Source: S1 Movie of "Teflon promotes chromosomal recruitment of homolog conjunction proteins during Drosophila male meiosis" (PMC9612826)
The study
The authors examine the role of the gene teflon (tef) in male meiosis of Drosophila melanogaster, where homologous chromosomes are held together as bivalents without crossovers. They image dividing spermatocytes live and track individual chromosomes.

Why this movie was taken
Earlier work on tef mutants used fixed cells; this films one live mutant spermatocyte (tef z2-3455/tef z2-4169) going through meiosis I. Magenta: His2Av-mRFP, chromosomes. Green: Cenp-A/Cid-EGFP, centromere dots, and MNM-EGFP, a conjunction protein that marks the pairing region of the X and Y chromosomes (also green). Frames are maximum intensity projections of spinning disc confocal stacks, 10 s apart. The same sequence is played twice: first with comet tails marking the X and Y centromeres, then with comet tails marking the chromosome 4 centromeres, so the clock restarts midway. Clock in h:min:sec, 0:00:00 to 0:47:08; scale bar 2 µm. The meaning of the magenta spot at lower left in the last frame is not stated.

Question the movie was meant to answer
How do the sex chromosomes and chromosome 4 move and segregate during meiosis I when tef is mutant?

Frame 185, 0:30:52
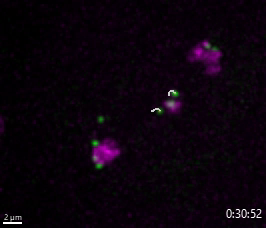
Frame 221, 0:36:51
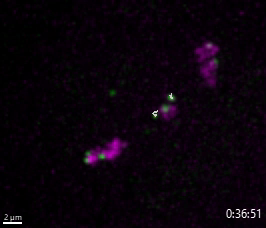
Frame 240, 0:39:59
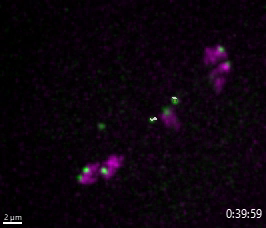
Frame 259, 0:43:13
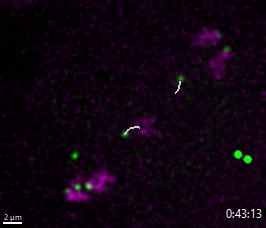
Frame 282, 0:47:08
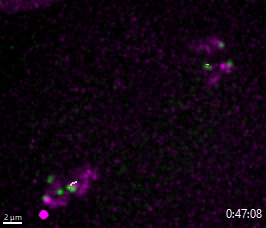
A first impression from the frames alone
One sex centromere goes to its pole almost bare, while nearly all visible X-Y His2Av chromatin follows the other. Seen: before anaphase, the X-Y chromatin is one small body, no larger by eye than a single autosome. At 42:53-44:14 that body follows the lower sex centromere by about 2-3 µm. The upper sex centromere crosses to its pole with no chromatin above background, looking like a fourth chromosome. Known: X and Y are both large and the Y is heterochromatic, so a DNA body is expected with each. Inference: the bare centromere may be the Y with little His2Av-mRFP signal, which would make the chromatin-bearing one the X. Alternatives are a very stretched chromosome, chromatin too dim at that depth, a broken centric fragment, or X and Y arms carried to one pole. The notes say X and Y disjoin, but the frames prove only that their centromeres do.

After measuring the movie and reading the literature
Y centromere looks bare: Y carries little His2Av
When the X and Y part in this cell, the red histone marker stays almost entirely with one centromere, which fits a 2018 report that the fly Y chromosome carries very little of this marker and gives no sign of a segregation error, although Y DNA itself was not imaged.

Two limits come first. No DNA dye or Y-specific label was available, so where the Y's DNA goes is not measured. And the count is small: one cell measured, plus one more seen only as stills.

In this tef mutant spermatocyte the X and Y stay joined on the spindle long after other pairs have fallen apart, then separate at about 42 minutes. The first reader noticed that nearly all visible chromatin goes with one sex centromere. The pixels agree. In the second playing, where no tails cover these centromeres, the dots move from 5 to 16 µm apart. Over seven frames the body behind the lower dot holds about 17,300 units of His2Av, close to either upper autosome (about 21,000 and 19,000); the upper dot and the region trailing it hold about 2,550, near 15%. A cruder global background gave 17-44%. The upper dot is faintly labelled rather than empty: a smear within 1.6 µm exceeds both flanks in 12 of 13 frames, and no consistent trail lies farther back.

The reader's guess, a Y poor in His2Av, is supported. The source's Fig 1A shows this cell and labels the upper dot Y; Fig 1E shows a near-bare Y in a second cell, so 2 of 2 displayed tef cells agree. The authors report two-fold Cenp-A on the Y centromere. My rough ratio is weaker, 1.39, above 1 in 15 of 17 frames and below in two.

The result is already in print. PMC5957430, with the same markers, says in its S5 Fig legend that the Y dot has minimal His2Av-mRFP at the metaphase/anaphase transition, that the Y contains very low levels of it, and that on the X it lies mainly in the centromere-distal arm. That last point explains the gap between the X centromere and its trailing body. I read the legend, not the image.

Rivals do less well. A bright stretched Y should leave a longer trail. Depth is not the problem, since autosomes near the same pole are bright. A broken fragment would have to recur in the second cell. Y arms dragged with the X cannot be excluded from His2Av alone, but nothing points to it. S3 and S4 movies lack a centromere marker; one S3 cell shows threads to both poles, which gives no support.

So the observation is real and its explanation ordinary, with nothing to suggest tef is involved. The practical caution is that His2Av is a poor guide to where Y chromatin goes. Why the Y carries little His2Av is untested here.

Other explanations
Stretched Y: no consistent trail from 1.6 to 6.3 µm behind the upper centromere; a thread carrying very little His2Av would be missed. About 2%, while the faint smear is probably part of a weakly labelled Y.
Depth or dimness: nearby upper autosomes measure about 19,000-21,000. About 1%.
Broken centric fragment: would have to recur in the second cell of Fig 1E and in the XY cells of PMC5957430. About 1%.
X and Y arms carried to one pole: the lower body is about one autosome, unchanged from before, and MNM-EGFP disappears on time in Fig 1B. Since His2Av barely marks the Y, the movie alone cannot exclude this. About 1%.
Overlay or compression artefact as main cause: rejected, seen in the tail-free playing and in the figure stills.

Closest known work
PMC5957430 (kinetochore behavior in Drosophila spermatocytes, PLoS Genet 2018), opened by passages. Same: live spermatocytes, same two markers, Y dot with minimal His2Av-mRFP at metaphase/anaphase I, Y with very low His2Av-mRFP, X His2Av mainly in the distal arm, X0 cells as control (Cid quantified in n = 4 XY and 3 X0 cells). Differs: those cells were not tef mutants in the cited panel. Only the legend was read; the S5 image and S1 Text were not available. Left as new: only a rough 15% figure from one tef cell.
PMC7529252 (2020), opened by passages: XY splitting with MNM-EGFP; nothing found on Y His2Av.
PMC10688970 (2023), opened: no match for H2Av.
PMC3124471 and PMC7530609, abstracts only, not opened.

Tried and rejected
Fixed-disc photometry with global background (Y/X 0.17-0.44) was replaced by local background (about 0.15), because global background sits below local haze and the disc misses part of the X body. Summed corridor signal in a check rose to about 8,900 in late frames, which argued for a trail; with parallel local strips no consistent trail remained beyond 1.6 µm. Automatic tracking of the lagging chromosome 4 centromere failed before about frame 520; only later frames from the tail-free first playing were used. S3 and S4 as controls: no centromere marker. Measuring the Fig 1E stills in pixels: figure files were not available to scripts, so that cell is judged by eye.

